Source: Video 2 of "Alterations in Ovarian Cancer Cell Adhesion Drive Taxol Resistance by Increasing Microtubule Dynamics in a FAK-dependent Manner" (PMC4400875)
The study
The authors isolate Taxol-resistant populations from the human ovarian cancer lines SKOV3 and OVCAR3 by repeated exposure to 10 nM Taxol with recovery periods, and compare their microtubules and adhesion to the extracellular matrix with those of the parental cells.

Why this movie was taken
It is the Taxol-resistant SKOV3 example of live microtubule plus-end imaging; Video 1 is the parental counterpart. Cells were transfected with red fluorescent EB3 (called mApple-EB3 in the methods, mCherry-EB3 in the legends), a protein that binds the growing plus ends of microtubules. The only colour shown is red, the EB3 signal. Single panel, widefield epifluorescence, 100x oil objective, 37 °C. The methods give one image per second for 2 min, but this file has about 43 frames, so its exact time span is uncertain. No clock or scale bar is visible in the frames supplied. No drug addition is mentioned for this movie.

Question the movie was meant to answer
How do growing microtubule ends behave in a living Taxol-resistant SKOV3 cell: how many are there, where are they, and how do they move?

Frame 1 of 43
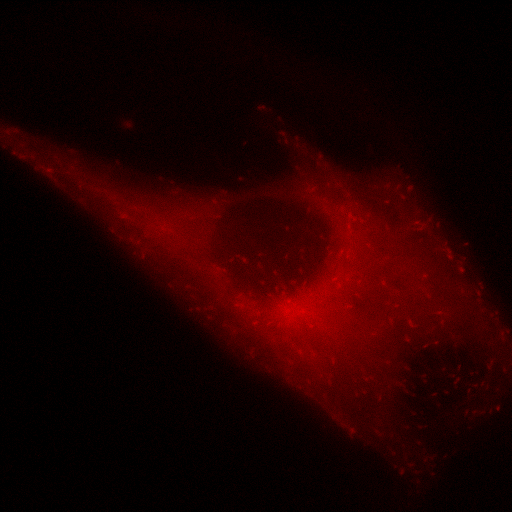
This Taxol-resistant SKOV3 cell keeps its microtubule network turning over by adding GTP-tubulin at plus ends, and EB3 marks the ends that are growing. EB3 recognises the nucleotide state of freshly added tubulin and falls off as the lattice ages behind the tip, so each growing end carries a short comet, while pausing or shrinking ends go largely unlabelled. Taxol binds the lattice and suppresses these dynamics; with no drug addition mentioned, the movie probes the growth that the resistant cell sustains by itself.

The interphase cell is polarised, with a long tapering process at one end and a broad, spread region at the other. Well over a hundred short comets are visible, so many microtubules are growing at once, throughout the cytoplasm and right up to the margins. They stand out best in the thin spread region, where less unbound EB3 lies in the light path. The nucleus largely excludes EB3, and the comets across it probably belong to microtubules passing over or under it. The brightest haze, beside the nucleus, probably marks the centrosome region, though thick cytoplasm full of soluble EB3 would look similar. One frame cannot give growth direction or speed.

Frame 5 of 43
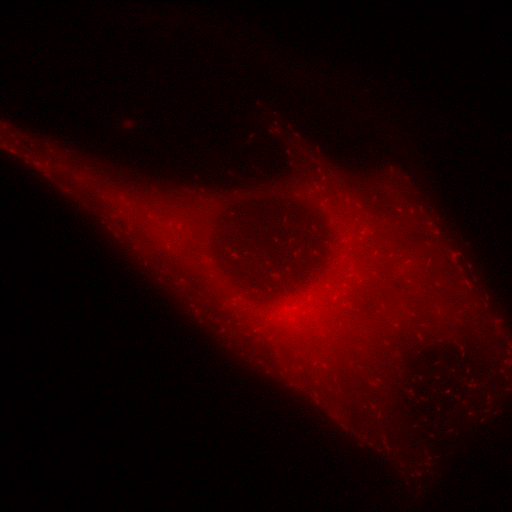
The plus ends are advancing: microtubules keep adding tubulin at their tips, and EB3 moves with each new cap while the cell outline and nucleus stay put. One well-isolated comet in the spread region moves steadily, frame after frame, away from the nucleus and toward the broad margin, so this microtubule grows without a visible pause. Over the nucleus, growing ends that were concentrated along its edge beside the bright haze now lie scattered farther across it. Both movements point away from the haze, strengthening the case that it holds the centrosome, although microtubules growing from other sites could contribute.

Comets remain abundant throughout, so new or rescued growing ends must roughly replace those that pause or switch to shrinkage. At the broad margin some comets lie parallel to the edge, perhaps where growing tips are deflected by the cortex. Growth is therefore active in this resistant cell, but without scale and timing its rate cannot be compared with that of the parental cells.

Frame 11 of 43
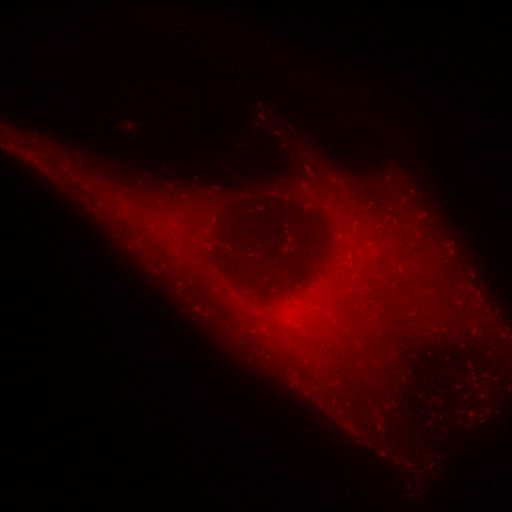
The cell holds a steady state: its population of growing microtubules stays large and similarly distributed, while the individual growing ends move on or are replaced. About half of the ends growing at frame 5 can still be followed at frame 11, each displaced along its own path, and the rest have been replaced by new or rescued ends. Comets still fill the thin spread region, line the broad margin and reach the tip of the small side protrusion. The row of comets that ran parallel to the broad edge is breaking up into more mixed directions, so it was a passing set of growing ends rather than a stable cortical structure.

Over the nucleus, growing ends remain about as numerous as before but have spread out, and several form a short file in the last two frames. They may be following a shared track, perhaps a microtubule bundle, though chance alignment is possible. The haze beside the nucleus stays in place, as expected of a centrosome region.

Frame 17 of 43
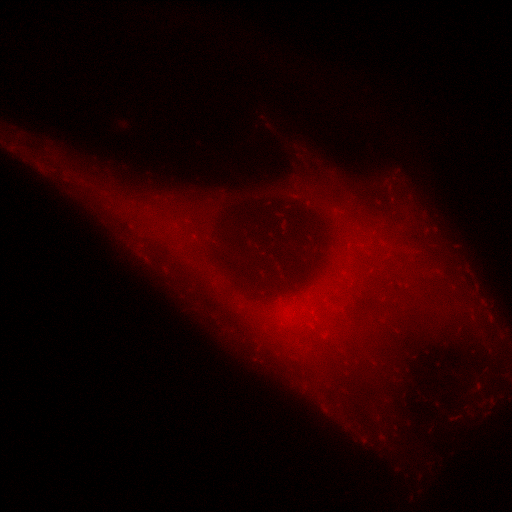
The cell keeps its microtubule growth near a steady level while the sites of growth shift locally. Over the nucleus, growing ends stay numerous and become more scattered. The short file there has not simply dispersed: a bright, elongated EB3 signal persists on that path and advances away from the haze, at roughly two thirds of the pace typical of ends in this cell, while its neighbours change. It could be a slowly growing end or several ends following one another along a bundle, which modestly supports the shared-track idea.

At the broad margin, a new set of comets lies parallel to the edge. Because this alignment broke up and has returned, tips arriving there are probably being guided or bent along the cortex repeatedly, rather than all stopping on contact. EB3 reaches less far into the small side protrusion, through slight retraction or fewer ends growing to its tip; the frames cannot separate these.

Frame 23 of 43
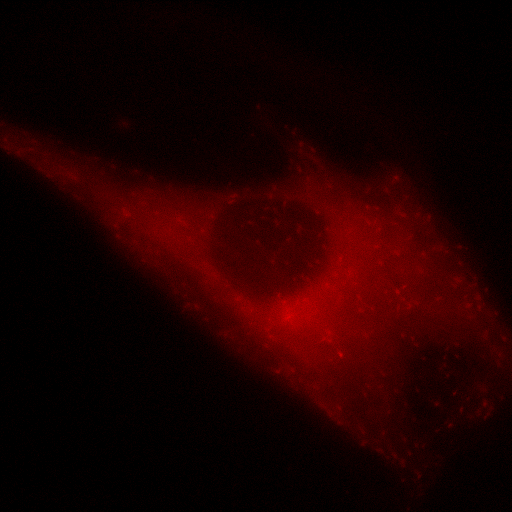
Individual microtubules in this resistant cell can sustain growth. One bright plus end, starting just outside the haze beside the nucleus, advances in every frame along a nearly straight path toward the spread region, at a fairly even pace and with no visible pause or turn. A fainter comet trails it on a similar course, so two neighbouring microtubules probably grow along a common route. Their outward direction again fits a centrosomal origin for microtubules near the haze, although it does not exclude Golgi or other sites.

The elongated EB3 signal over the nucleus has gone from its former position, so it was a passing growth event rather than a lasting structure, which weakens the shared-track idea. At the broad margin, the long comets parallel to the edge have largely given way to shorter, scattered ones. EB3 again marks the very tip of the small protrusion, making fewer growing ends a better explanation than lasting retraction for its earlier loss. Overall comet abundance remains similar.

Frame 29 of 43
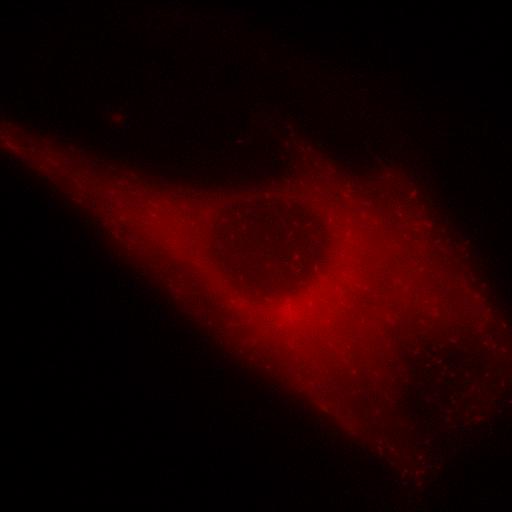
Several microtubules in this resistant cell keep growing for many frames on end, but their pace can change. The bright plus end followed earlier continues along nearly the same outward line, then slows to about two thirds of its former advance per frame as its EB3 comet becomes fainter. Slower tubulin addition would explain both, because EB3 signal at a growing end rises and falls with assembly rate in purified systems (PMC6398475), although a tip tilting out of focus could also dim it. Because the tip still advances, this is not a switch to shrinkage.

A second growing end, midway between the nucleus and the broad margin, also advances outward on a gently bending course. Over the nucleus, a bright comet moves inward from the edge and away from the haze. These paths diverge, as expected of a radial array centred near the haze, though non-centrosomal microtubules could add to it. Early in the interval EB3 briefly condenses into a compact bright spot inside the haze, where young plus ends may be crowding at a centrosome.

EB3 has left the tip of the small protrusion again while comets persist nearer its base, so growing ends probably reach the tip only intermittently. The overall distribution of growth is otherwise unchanged.

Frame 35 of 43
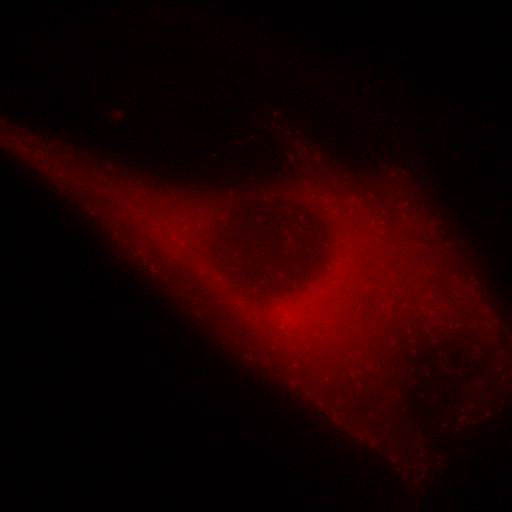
The cell keeps sending growing microtubule ends into its thinnest extensions. EB3 comets are back at the tip of the small protrusion, and several more lie in a loose line beside it, in an area that otherwise looks almost empty. They are not one file: two of them separate from nearly the same place and move in opposite directions, one toward the protrusion's tip and one away from it, while a third grows away from the cell body. The end heading for the tip retraces the curved path that an end took in the first frames, so a lasting thin route lies there. A very thin sheet of cytoplasm, or fine strands with too little soluble EB3 to show, could carry these microtubules, so the cell likely extends beyond its bright outline. The return to the tip supports intermittent delivery of growing ends. At the pointed corner of the spread region, comets form a curved file, perhaps because the narrowing edges channel microtubules together.

Over the nucleus, the bright comet seen earlier appears to have moved farther from the haze, ending among several others in a short cluster, although crowding makes its identity uncertain. The outward-growing comets followed earlier can no longer be picked out confidently; they may have stopped growing or left focus. Comets in the thick cytoplasm and tapering process are fainter and the haze is more diffuse, most simply through defocus or bleaching, so a decline in growth cannot be inferred.

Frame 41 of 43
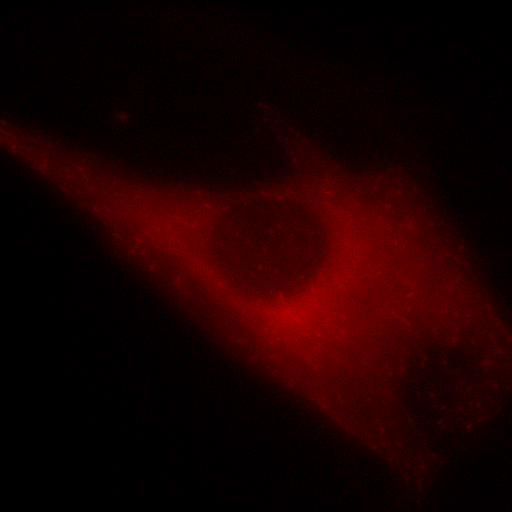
The cell is still growing microtubules at many sites, including close to the probable centrosome. Distinct EB3 comets appear beside the perinuclear haze partway through the interval, and several remain around it. That fits new ends emerging there, although ends crossing from elsewhere or a small focus shift could also reveal them. Between the haze and the broad margin, a small group of elongated comets advances outward at close to the pace seen earlier in the cell, so growth there has not clearly slowed even though the comets are fainter.

At the small protrusion, an elongated comet now lies slightly beyond the previous tip, and EB3 traces the protrusion from base to tip. The loose line beside it has disappeared, so those ends were transient. Over the nucleus, the short cluster has dispersed into small, scattered comets. Fainter comets along part of the broad margin may reflect focus or bleaching; growing ends remain abundant in the thin spread region, so overall growth has not clearly fallen.

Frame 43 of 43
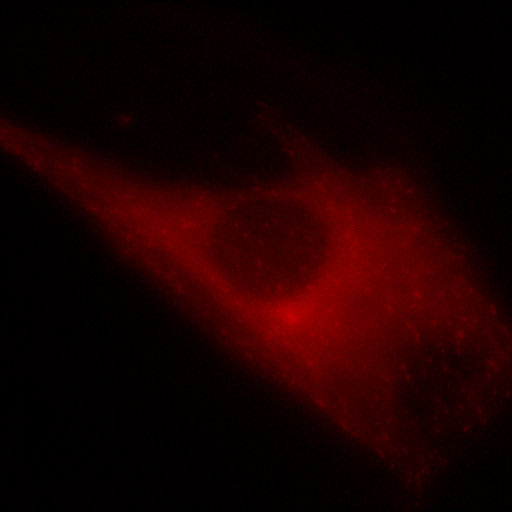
The cell ends the movie with microtubule growth still active and widespread. Within the perinuclear haze, EB3 signal gathers into one compact bright focus, seen in both new frames. Similar compact spots came and went earlier inside the same haze, and their position shifts by about a comet's length or more, so they more likely mark crowds of young plus ends around a centrosome than one fixed body. In fibroblasts, an active centrosome does look like a bright cluster of EB3 comets made by many short-lived microtubules (PMC6698575). A small focus shift could also sharpen such a cluster, and no centrosome marker confirms it.

Between this focus and the broad margin, elongated comets now lie farther out, in a bent file, so outward growth there continues, though successive ends on one route remain possible. Over the nucleus the comets have rearranged again, and fainter ones persist at the tip of the small protrusion.

Across the movie, this resistant cell sustains abundant, largely outward growth into its margins. Whether the rate differs from parental cells needs calibrated tracking.

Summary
Microtubules grow by adding GTP-tubulin at their plus ends. EB3 binds this fresh cap, so each growing end carries a comet that disappears when growth stops. Times are frame numbers, because the true interval is uncertain.

In frame 1, this polarised, Taxol-resistant interphase cell has hundreds of growing ends, spread from the perinuclear haze to the margins. By frame 5 they are advancing, and by frame 11 about half of the ends followed at frame 5 have stopped or been lost from view, yet the total stays similar and the cell's shape barely changes. Ends that stop are therefore being roughly replaced. Around frames 13–29, individual ends grow outward for many frames on straight or gently bent paths; one bright end slows as its comet fades (frames 26–29). Over the nucleus, growing ends repeatedly rearrange, and in the small side protrusion they reach the tip intermittently. Comets dim gradually from early on, more than the cell as a whole, as bleaching with slight defocus would do; growth continues through frame 43. A compact EB3 focus comes and goes inside the haze (clearest at frames 24, 33 and 42–43), suggesting a centrosome.

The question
The movie answers this for one cell, except for absolute rates. Number: roughly 200–240 moving ends can be followed at once through most of the movie (frames 4–34); later dimming prevents a test for decline. Location: they occur throughout the cytoplasm, over or under the nucleus, and up to the margins, most distinctly in the thin spread region. Movement: about 70% of tracked ends move outward and about 12% inward relative to the perinuclear haze, and the centre that best fits their directions falls on that haze. Nine in ten ends in the tapering process, and all of those tracked in the small protrusion, grow toward its tip. A typical end advances about 3% of the nucleus's length per frame, with no slowing late in the movie. Rates in micrometres per second and catastrophe frequency remain unmeasured without scale and timing. In the parental example, ends move about two thirds as far per frame, but that file has more frames and unequal intervals could account for this, so two single cells cannot show a difference.

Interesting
1. Growing ends run along the cell's two long sides through most of the movie, most strictly along the side leading to the pointed corner, where they head almost only toward the corner. At the short broad margin, edge-parallel comets break up and return (frames 7–9, 10–15, 16–18). The cortex, actin or adhesions may guide arriving tips. I am sure of the pattern along the long sides, less so at the short margin, and unsure of the cause. Co-imaging EB3 with actin and paxillin, then perturbing actin or CLASP, would test this.

2. In nearly empty-looking space beside the small protrusion, growing ends use the same thin path at different times, toward the protrusion's tip (frames 1–11, 32–37) and away from it (frames 25–30); at frames 32–35 two ends leave nearly the same place in opposite directions. An unseen thin sheet or fine strand of cytoplasm probably lies there, and ends may start or be rescued within it. I am sure of the movements; the structure and the local origin are guesses. A membrane marker and a tubulin label would test both.

3. Within the spread region, a persistent patch has little EB3 haze but many crisp comets (frames 1–43), and their paths curve and cross more than elsewhere. The cell may be locally thin there, or an organelle or overlying body may displace soluble EB3 and bend the microtubules. I am sure of the patch, not its cause. Confocal z-stacks with volume and membrane markers would distinguish these.

